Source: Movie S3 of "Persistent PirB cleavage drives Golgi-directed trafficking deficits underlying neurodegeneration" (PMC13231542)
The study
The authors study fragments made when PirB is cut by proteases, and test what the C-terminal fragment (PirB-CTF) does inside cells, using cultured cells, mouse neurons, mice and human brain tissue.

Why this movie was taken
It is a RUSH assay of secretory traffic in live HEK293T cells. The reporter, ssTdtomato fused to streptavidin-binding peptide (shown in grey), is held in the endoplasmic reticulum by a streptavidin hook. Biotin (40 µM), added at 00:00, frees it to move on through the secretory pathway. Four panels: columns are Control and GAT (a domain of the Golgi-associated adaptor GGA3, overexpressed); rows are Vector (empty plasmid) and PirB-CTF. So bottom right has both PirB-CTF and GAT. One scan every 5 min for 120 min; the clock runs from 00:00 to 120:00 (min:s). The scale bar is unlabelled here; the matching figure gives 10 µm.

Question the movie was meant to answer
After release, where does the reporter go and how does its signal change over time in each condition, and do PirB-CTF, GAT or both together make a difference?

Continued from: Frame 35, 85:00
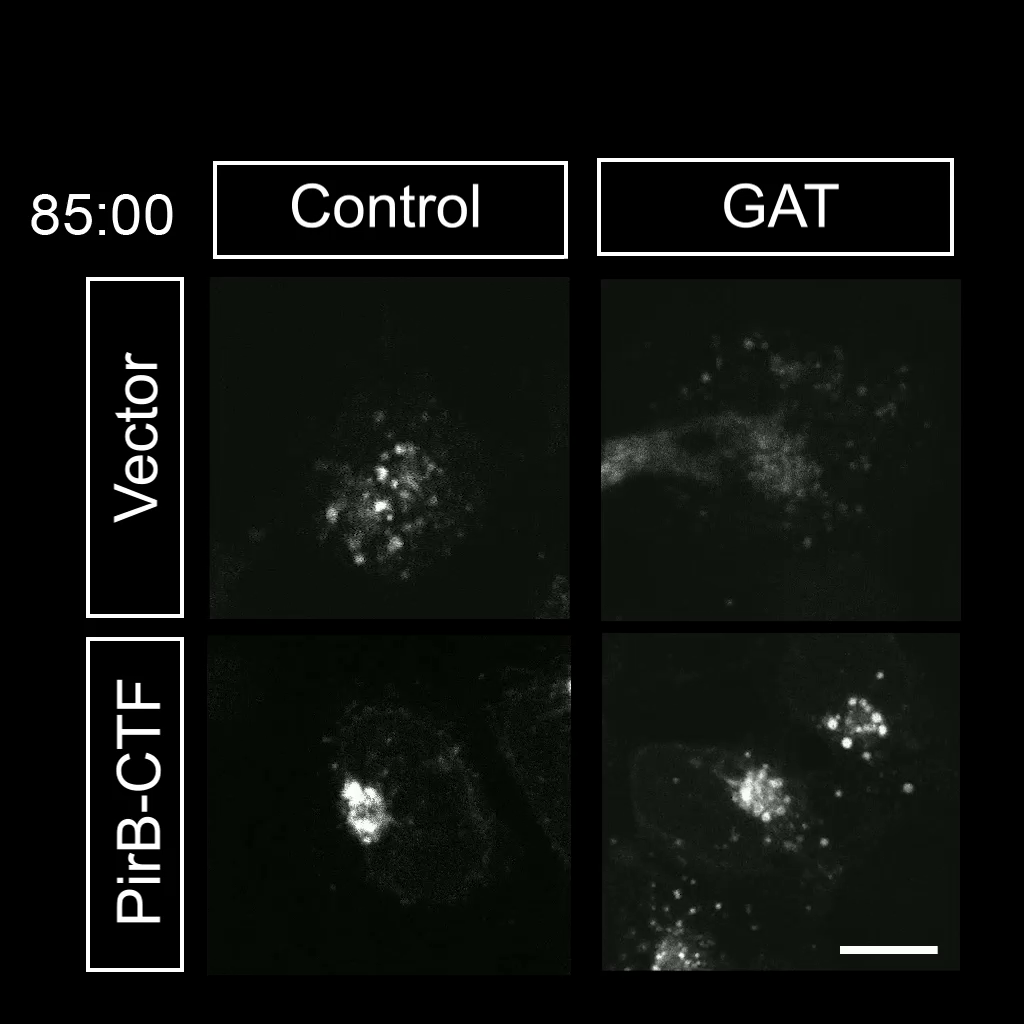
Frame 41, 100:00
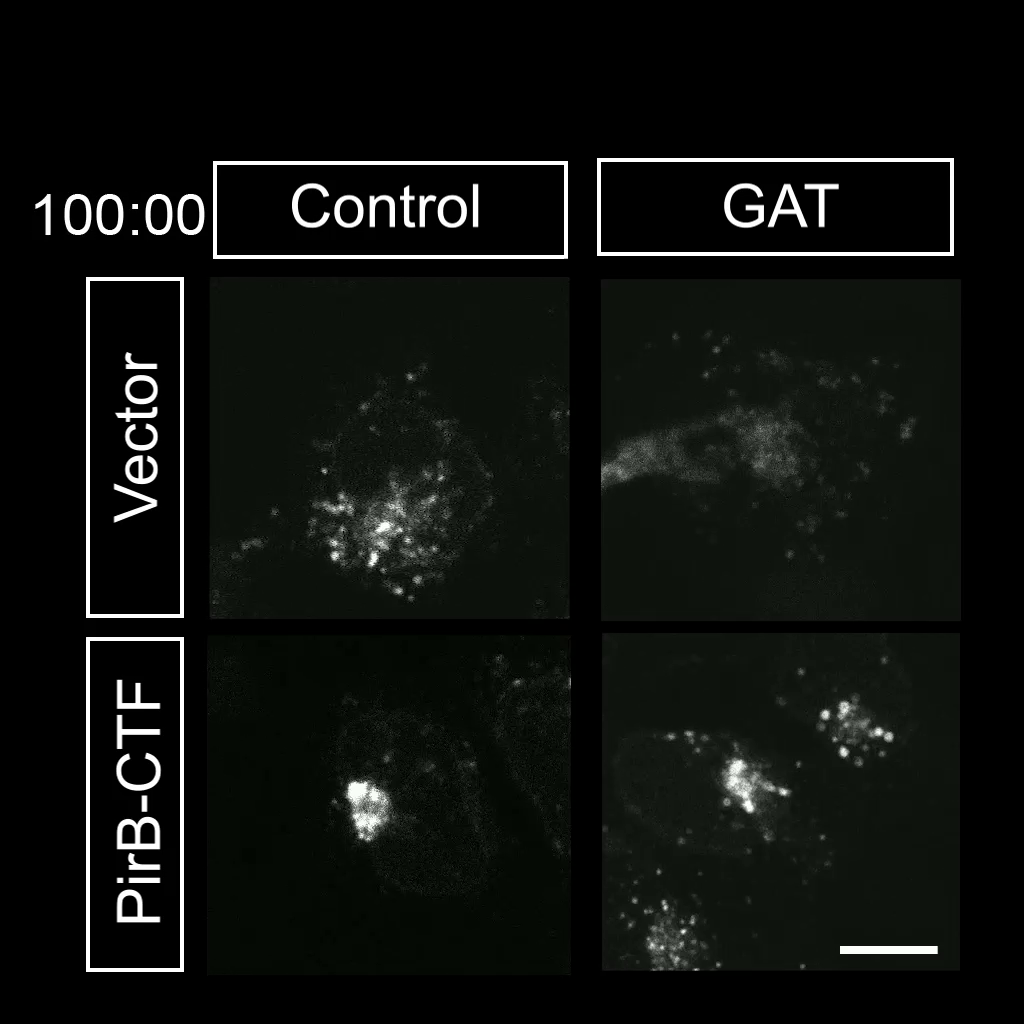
Cargo is still held in place in the PirB-CTF-only cell, whose juxtanuclear cluster stays compact and intense from 85:00 to 100:00 with only a few faint puncta elsewhere. This persistence supports an exit defect, although continued supply could help keep the cluster bright.

With PirB-CTF + GAT, cargo is redistributing but not clearing. Puncta line the nuclear edge by 95:00-100:00, while the central cluster becomes irregular and puts out a short, beaded extension, perhaps a tubule or carriers leaving. The neighbour's bright bodies shift and spread slightly, and the cell below keeps many dispersed puncta. Partial relief by GAT remains plausible, but so does Golgi fragmentation.

The Vector/Control cell blurs and dims at 90:00, then shows abundant puncta and a faint nuclear rim at 95:00. Recovery that fast points to focus, so some of its earlier dimming was probably not secretion; cargo is dispersed but still inside. In Vector/GAT, sparse peripheral puncta persist, and the central haze is continuous with the bright neighbouring process, so it may not be this cell's Golgi.

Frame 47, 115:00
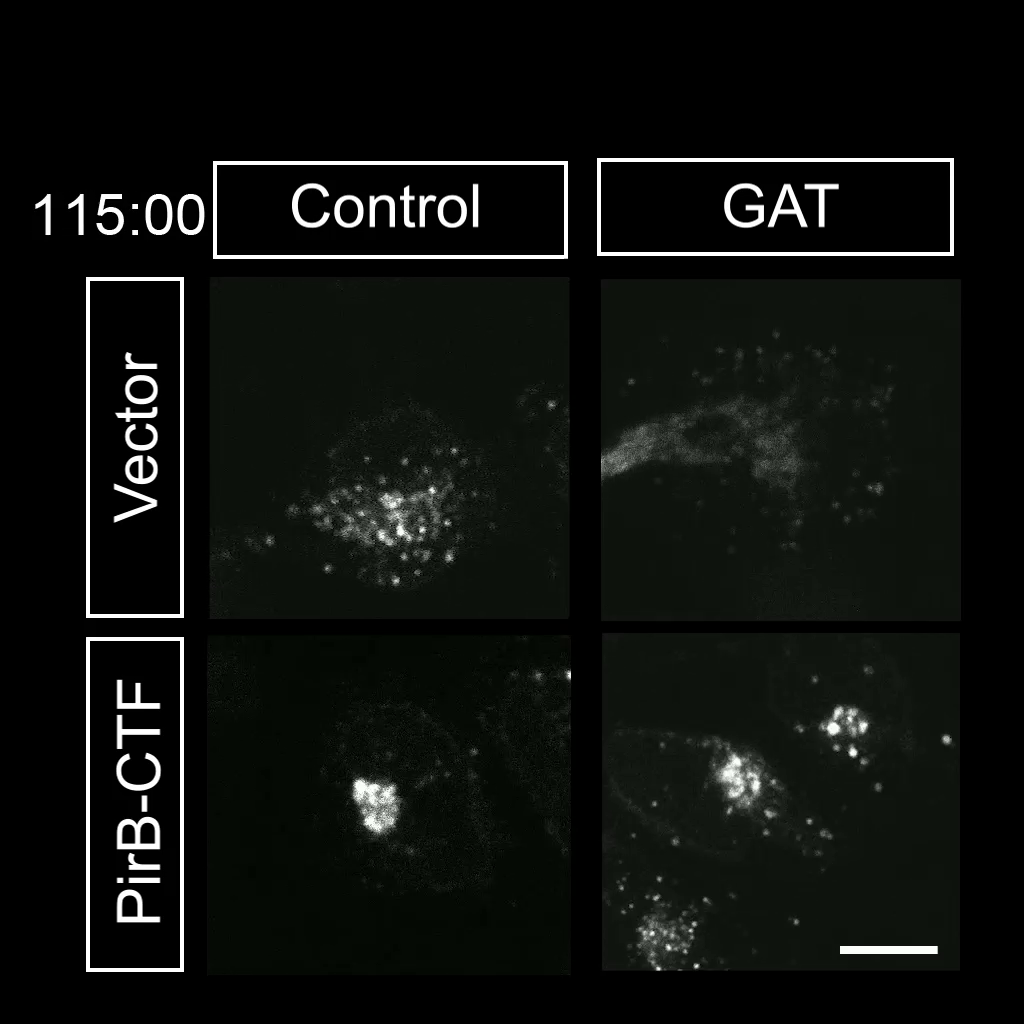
The PirB-CTF-only cell still holds its cargo nearly two hours after release: its juxtanuclear cluster keeps its size and brightness. A small tail of puncta beside it at 110:00 is gone by 115:00, so any export is too small, or too well matched by supply, to drain it.

With PirB-CTF + GAT, the beaded extension disappears by 105:00 and the cluster becomes grainier, while puncta trail into the cytoplasm away from the nucleus by 110:00-115:00. That fits partial outward transport. The neighbour, however, draws most of its bright bodies back into a tight group, so its earlier spreading was not steady export. A faint nuclear rim remains in the central cell, so residual or newly made ER cargo may still feed its Golgi.

The Vector/Control cell keeps many separate puncta without regrouping. Their persistence suggests that some are endosomes or lysosomes, where tdTomato can survive, rather than carriers about to fuse. Vector/GAT keeps only sparse, faint puncta around the neighbour's haze, with little further change.

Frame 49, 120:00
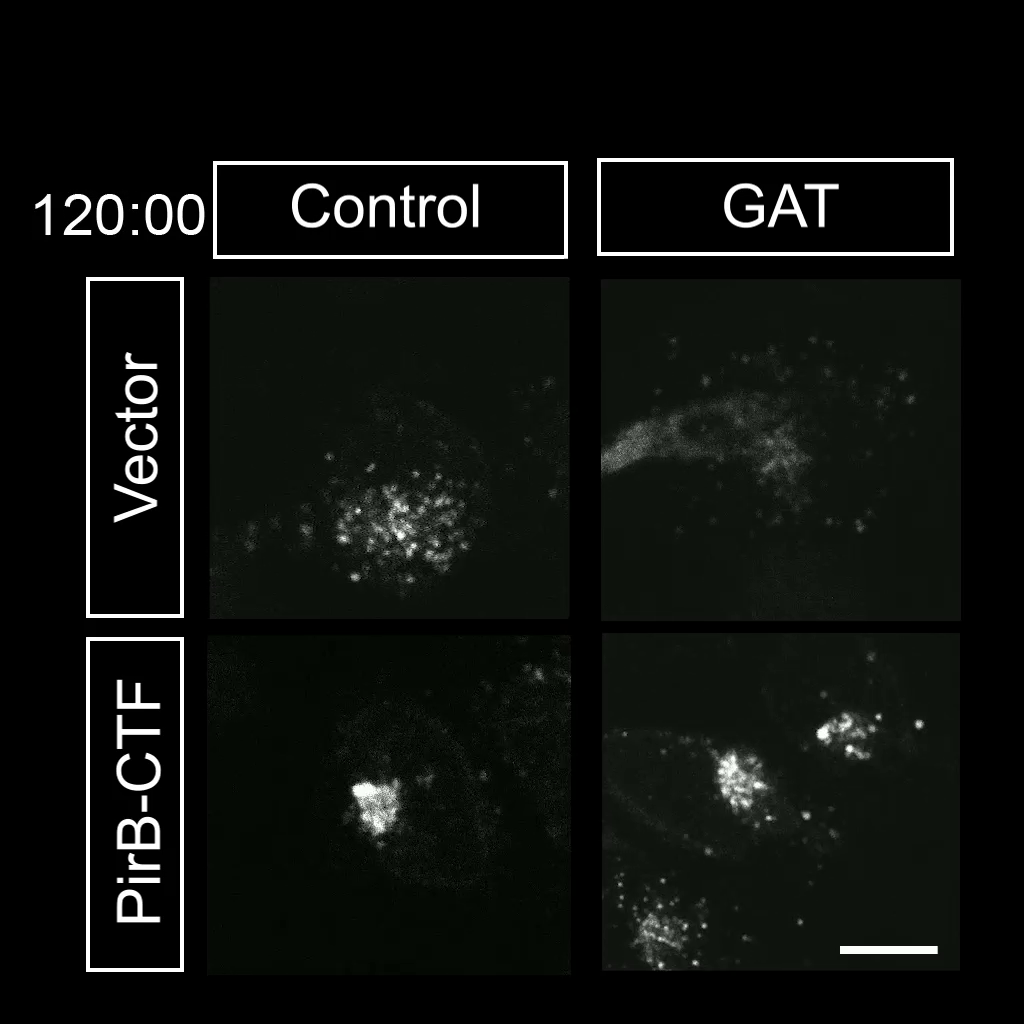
The system ends with cargo located differently in each condition, and little new happens in these last five minutes. The PirB-CTF-only cell still holds its cargo in one compact juxtanuclear cluster, now slightly uneven with its most intense part at one end. The cargo reached this Golgi-like compartment but did not visibly drain, so impaired exit remains the best reading, though saturation or resupply could mask slow loss.

With PirB-CTF + GAT, the central cluster tightens and fewer puncta trail from it, so the trail I read as outward transport at 115:00 was not sustained. Scattered puncta persist around all three cells, so any relief by GAT is partial at most.

The Vector/Control cell keeps abundant puncta that have rearranged since 115:00. They are probably mobile endosomes or carriers, so its cargo has dispersed rather than been fully secreted. Vector/GAT keeps only faint, scattered puncta. With so few cells and no Golgi marker, these differences need quantification.

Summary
Biotin frees tdTomato cargo from its ER hook, and cells then carry it through the Golgi toward post-Golgi compartments. At 00:00 the cargo still marks the nuclear envelope and surrounding ER, most strongly in Vector/Control. That cell gathers it into a juxtanuclear, Golgi-like cluster by 05:00, densest around 15:00. The cluster loosens from 25:00, with about half its signal gone by 40:00, while the cell as a whole dims little. The cargo is mostly separate puncta by 85:00-120:00.

With GAT alone, cargo collects in several scattered patches (10:00-25:00), which fade from 60:00 and leave sparse puncta by 100:00. With PirB-CTF alone, filling is slow: a modest focus becomes a bright, compact cluster by 35:00-40:00, gains until about 70:00 and stays within about a tenth of that level to 120:00. With PirB-CTF + GAT, the central cell forms its cluster at 20:00-25:00. Bright puncta appear around it from about 70:00, and the cluster loses about a fifth of its 40:00-50:00 signal but remains at 120:00. A neighbour's cluster falls to about half of its 35:00 signal, and a third cell at the field edge disperses into many puncta.

Compartment identities are inferred from position and timing, and no plasma-membrane fusion is visible.

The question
The movie answers partly. In the cells shown, PirB-CTF does not stop cargo reaching a Golgi-like compartment, but is associated with its prolonged retention there: compare Vector/Control with PirB-CTF alone at 55:00, 100:00 and 120:00. The study's companion movie repeats this contrast in another pair of cells: Vector cargo is dispersed by 60:00, while a PirB-CTF cell keeps its cluster to 120:00. GAT alone gives dispersed filling (25:00), then strong signal loss (100:00), although focus shifts (40:00, 50:00) and a bright neighbour, whose process overlies the central patches, confuse that panel. With both, the clusters lose some signal and more bright puncta lie outside them (100:00, 120:00) than with PirB-CTF alone. This suggests partial relief, varying from cell to cell, because the central cluster persists and the neighbour's spreading partly reversed. One to three cells per condition, unequal starting signal, display saturation and no Golgi marker prevent a firm conclusion about rates or rescue.

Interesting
1. GAT alone scatters the cargo-filled compartment at 25:00, but two cells with PirB-CTF + GAT form compact clusters. PirB-CTF may bind or neutralize GAT, or expression may differ. Low confidence. Test by co-immunoprecipitation, an Arf-binding-deficient GAT mutant, and GM130/TGN46 staining with expression measured per cell.

2. The PirB-CTF-only cell fills its cluster by 35:00-40:00, against about 15:00 in Vector/Control. PirB-CTF may also slow ER-to-Golgi transport, but this cell began with little ER signal and many puncta, and a Vector cell in the companion movie is brightest only near 25:00. Low confidence. Test by matching cargo load and timing arrival against a Golgi marker; a 20 °C block and release would isolate exit.

3. Vector/Control keeps abundant puncta at 120:00, as does the companion Vector cell, although soluble cargo should leave the cell. Secretion may simply be unfinished: a soluble GFP cargo took about 4 h to clear U2OS cells [PMC6175952]. Some puncta may instead be endosomes or lysosomes, where DsRed-derived proteins such as tdTomato resist degradation [PMC10085801]. Moderate confidence that cargo persists inside, low about where. Test with LAMP1 and Rab markers, and by assaying secreted tdTomato in the medium.

